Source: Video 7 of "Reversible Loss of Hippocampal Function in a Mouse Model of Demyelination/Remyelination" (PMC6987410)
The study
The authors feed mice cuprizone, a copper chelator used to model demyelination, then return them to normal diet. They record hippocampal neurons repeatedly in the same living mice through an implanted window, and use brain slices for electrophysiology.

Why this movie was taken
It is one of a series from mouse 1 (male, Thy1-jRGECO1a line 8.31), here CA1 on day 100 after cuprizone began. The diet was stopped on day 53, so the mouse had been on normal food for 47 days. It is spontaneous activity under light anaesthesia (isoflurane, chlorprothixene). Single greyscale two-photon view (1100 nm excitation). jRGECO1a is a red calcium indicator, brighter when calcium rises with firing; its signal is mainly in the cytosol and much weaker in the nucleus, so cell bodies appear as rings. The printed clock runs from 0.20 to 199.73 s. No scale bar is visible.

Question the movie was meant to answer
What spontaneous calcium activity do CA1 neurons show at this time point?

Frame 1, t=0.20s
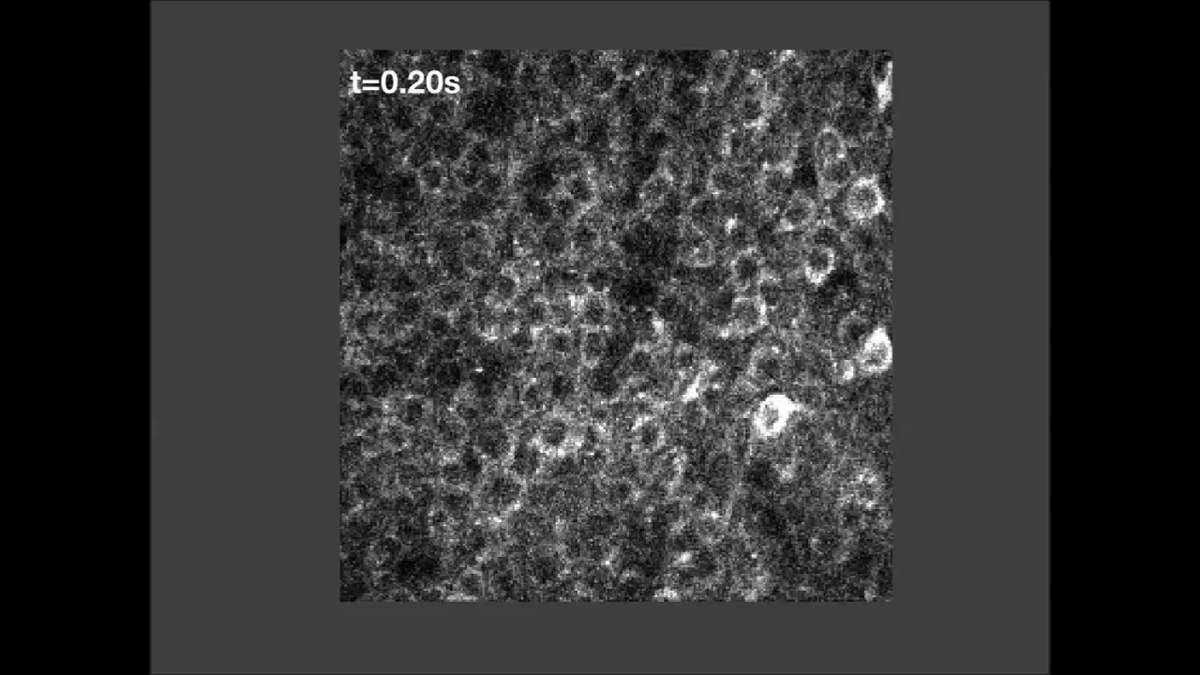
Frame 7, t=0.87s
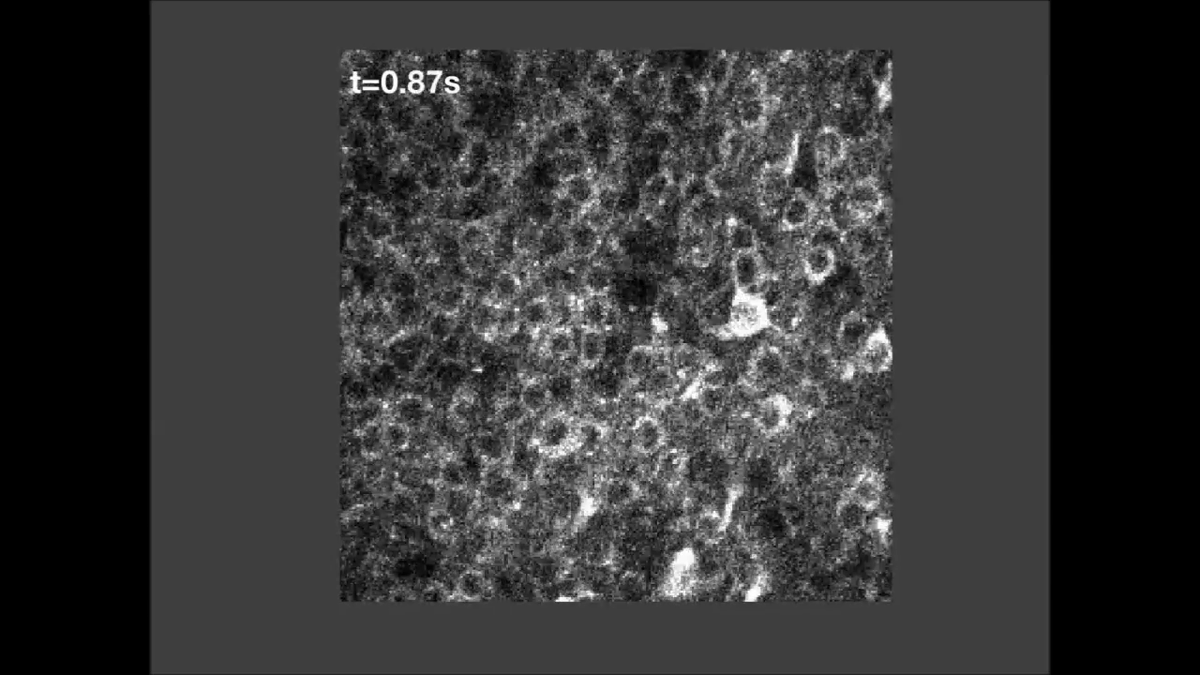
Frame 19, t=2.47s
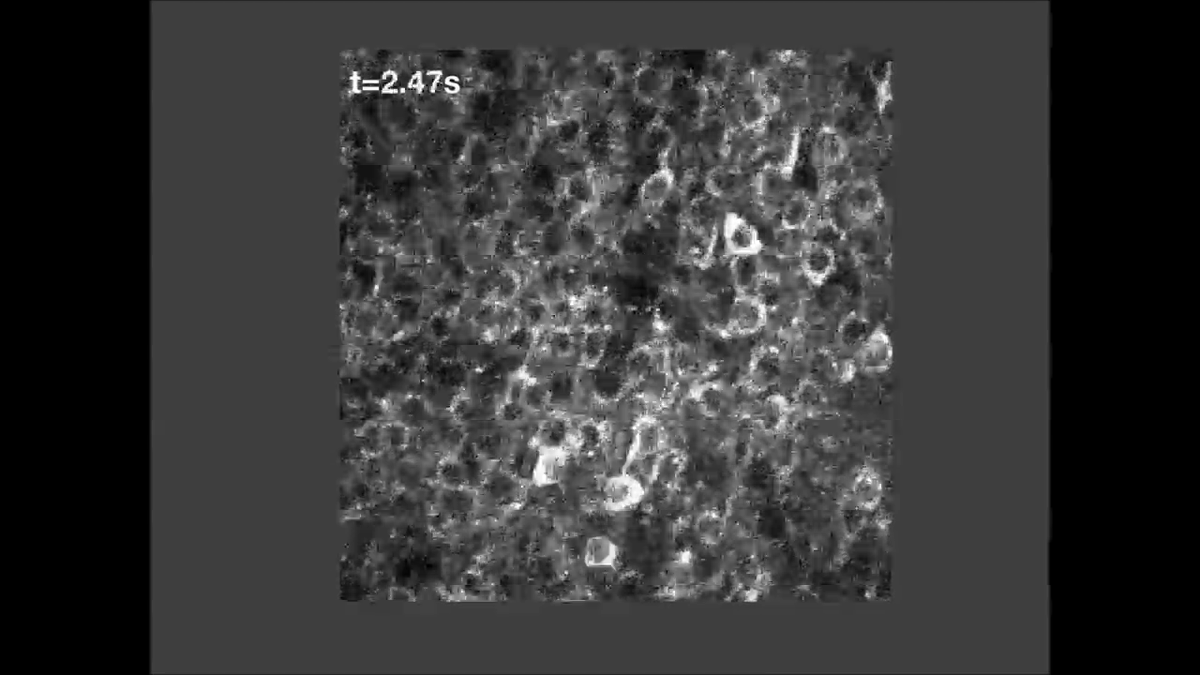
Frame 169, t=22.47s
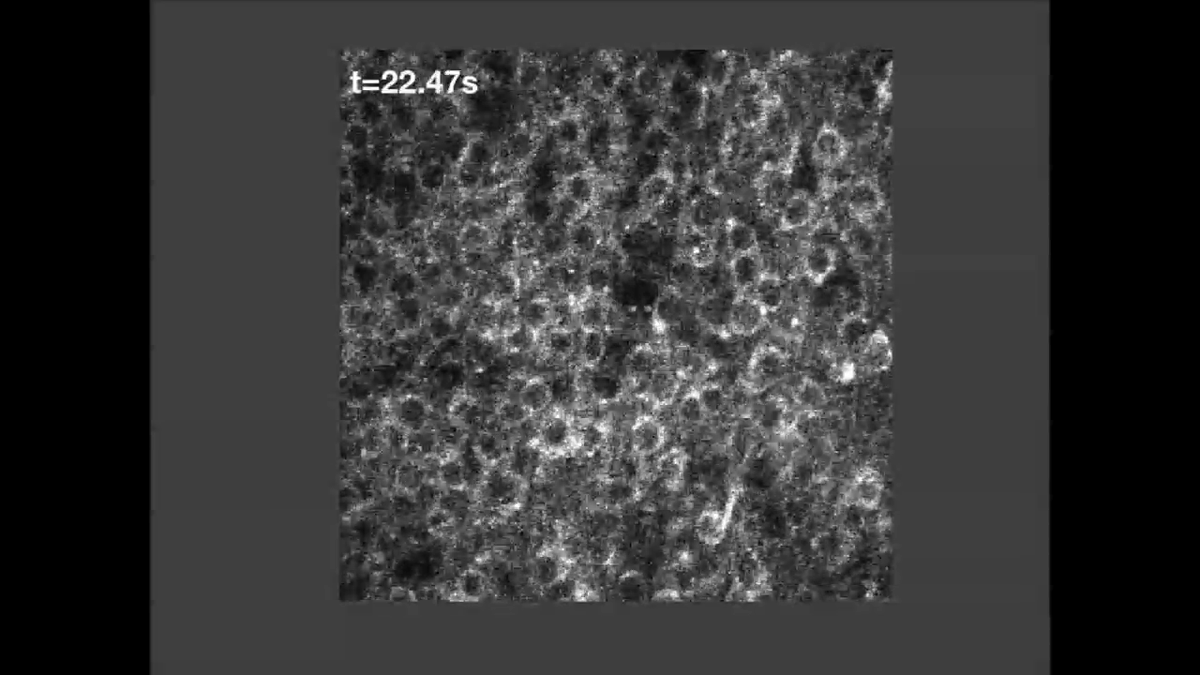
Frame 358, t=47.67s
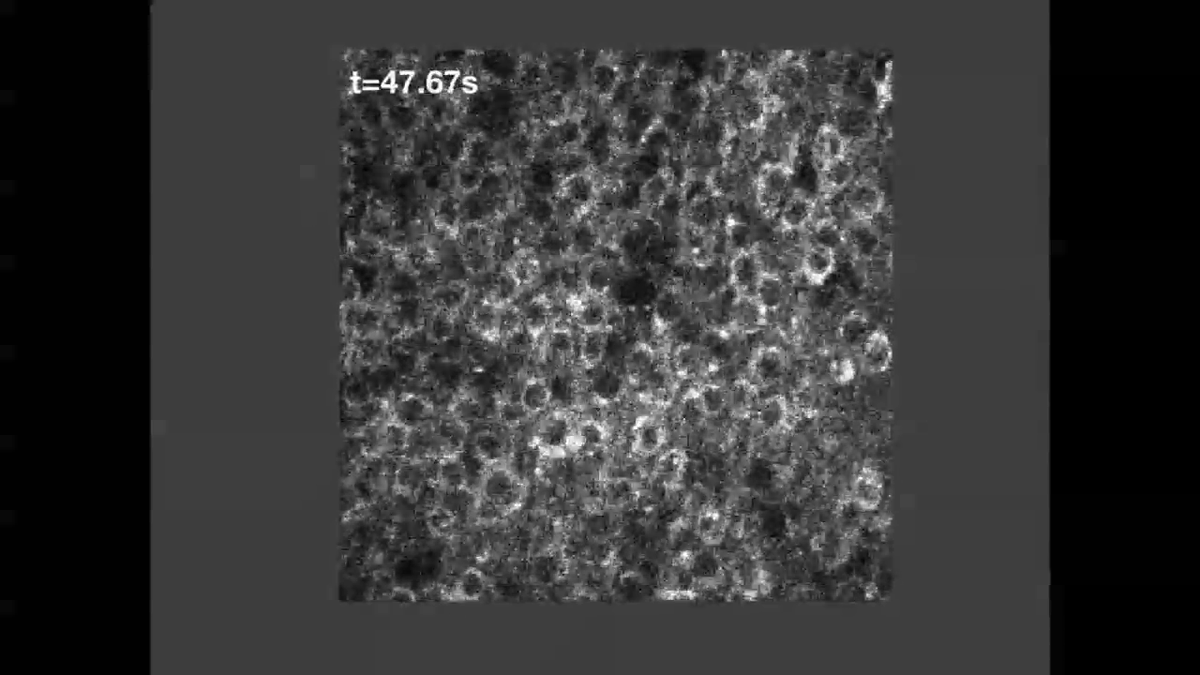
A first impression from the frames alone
The repeatedly active 'orphan' process may be a dendrite of the first bright soma, with events both shared with that soma and separate from it. The notes assign this process to a neuron outside the plane because the ring at its lower end is rarely active with it. The soma at its other end is a better candidate. A process runs from that soma toward the same place at 0.20 s, and soma and process are lit together at 62.93, 91.33 and 114.20 s, with the soma more modest at 98.13 s. The process is also bright while this soma is not clearly lit, at 17.27, 22.47, 22.87, 72.93, 125.40 and 137.00 s. At 188.27 s the soma is strong and the process is not clearly lit. If they are one cell, this neuron shows dendrite-only and soma-dominant calcium events, as local dendritic spikes or failed back-propagation could produce. A second neurite crossing the same spot is the main alternative.

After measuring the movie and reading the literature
Active process not tied to bright cell
A thin nerve-cell branch flashed about 40 times in 200 seconds in the memory area of a living mouse, but its flashes matched those of the suspected cell body only slightly more than chance, so it is more likely part of another cell whose body is not in view.

Two tests that would settle this cannot be run: there is no z-stack, and timing is limited to 0.4 s. What follows concerns one soma and one process in one movie.

The first reader proposed that a thin, often-flashing process is a dendrite of the brightest early soma, sometimes firing with it and sometimes alone. The cited frames are mostly right. The process is active, with 41 peaks against 23 for the soma, and drift is negligible.

The step to one cell is not supported. The traces correlate at 0.12 without a sharp zero-lag peak, and frames with both active number 15 where 11 are expected. Thirteen of 41 process peaks lie within two frames of a soma peak, against 9.2 expected. Some tests favour a real excess: 14 of 23 soma peaks have a process peak nearby, p=0.023, the whole-trace test gives p=0.036, and this soma ranks seventh of 98 for the process. But 7.5% of process-soma pairs at this distance are correlated as well, two visible soma-process pairs reach 0.77 and 0.39, and a synthetic 30% soma contribution would have been detected. Any coupling is weak. Shared network activity might explain it, but that is untested.

The stretch between them agrees. In 19 large soma events the process stays low in 11, and the joining path rises above its usual range in one, at 150.9 s, when a separate neurite in the gap is lit. In the control cell, soma activity carries along its trunk. Two independent neurites in the gap make still frames look continuous. A link outside the plane remains possible.

The pixels that follow the process form a sharp rod that widens upward into a soft cone and stops without turning to the soma. This suggests a dendrite rising out of focus to its own, unseen cell. The small ring at the lower end is a weaker candidate: slightly raised at process peaks (p=0.01), but silent at most. Orphans are ordinary here: 20 of 35 detected processes have no well-correlated soma nearby. Active processes also appear in all four other CA1 movies opened, pre-diet and control included, though not tested for coupling.

The paper measures only soma rings. Its supplementary day-100 panel plots this soma as cell 3 and shows the process without comment. The nearest work opened finds independent dendrite activity rare in cortical layer 2/3. The earlier note, a neuron outside the plane, remains the better reading, at about 75%.

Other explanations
1) Dendrite of the bright soma with mostly separate events (the finding, about 8%). For: the small excess and faint line above; a link could run out of plane, so a silent in-plane path does not exclude it. Against: r=0.12 against 0.77 and 0.39 in controls; process below 0.3 in 11 of 19 large soma events. 
2) Dendrite of the small ring at its lower end (about 12%). For: touches the ring in the mean and published images; ring signal at process peaks 0.054 against 0.026, p=0.01; four of the 41 process peaks have ring at 0.27-0.69. Against: process at ring peaks p=0.13; the 148.5 s ring event (0.68) has process 0.12-0.29; most process peaks have a silent ring. 
3) Other neurites crossing the gap: shown. segA and segB have their own events (segB at 18.6, 46.2, 131.4 s with soma and process quiet). This explains the apparent continuity, not the parent. 
4) Motion or compression making the events: unlikely; drift 0.3 px or less and a clean rod in the mean of 21 process-only peaks.

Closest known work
Nearest: PMC6821494 (opened), soma with traced dendrites in mouse motor cortex; most dendritic transients coincide with global events, independent L2/3 dendrite activity is rare. Same question; differs in traced continuity, cortex, awake task. PMC8815790 (opened): neurites and neighbours contaminate soma traces. PMC6664352 (opened, one passage): review of soma and dendrite signals. PMC13475495 (abstract only): CA3 dendrites mostly synchronous with soma. Left as new: nothing established.

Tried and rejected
Event detection at robust z 3.5 missed many process events. A bridge in the mean of shared events came mainly from 150.5 s; without it and t<3 s 0.08 against null 0.055, p=0.21. Soma x process interaction in the joining path, p=0.33. In a check the automatic search took the neighbouring neurite for this process, so its 'our process vs every soma' line is discarded; the rank of 7 of 98 uses the hand-drawn trace. A check ran out of memory, redone in a check. Process decay of about 175 ms (the paper's model value) at 0.4 s sampling lowers all correlations, controls included.

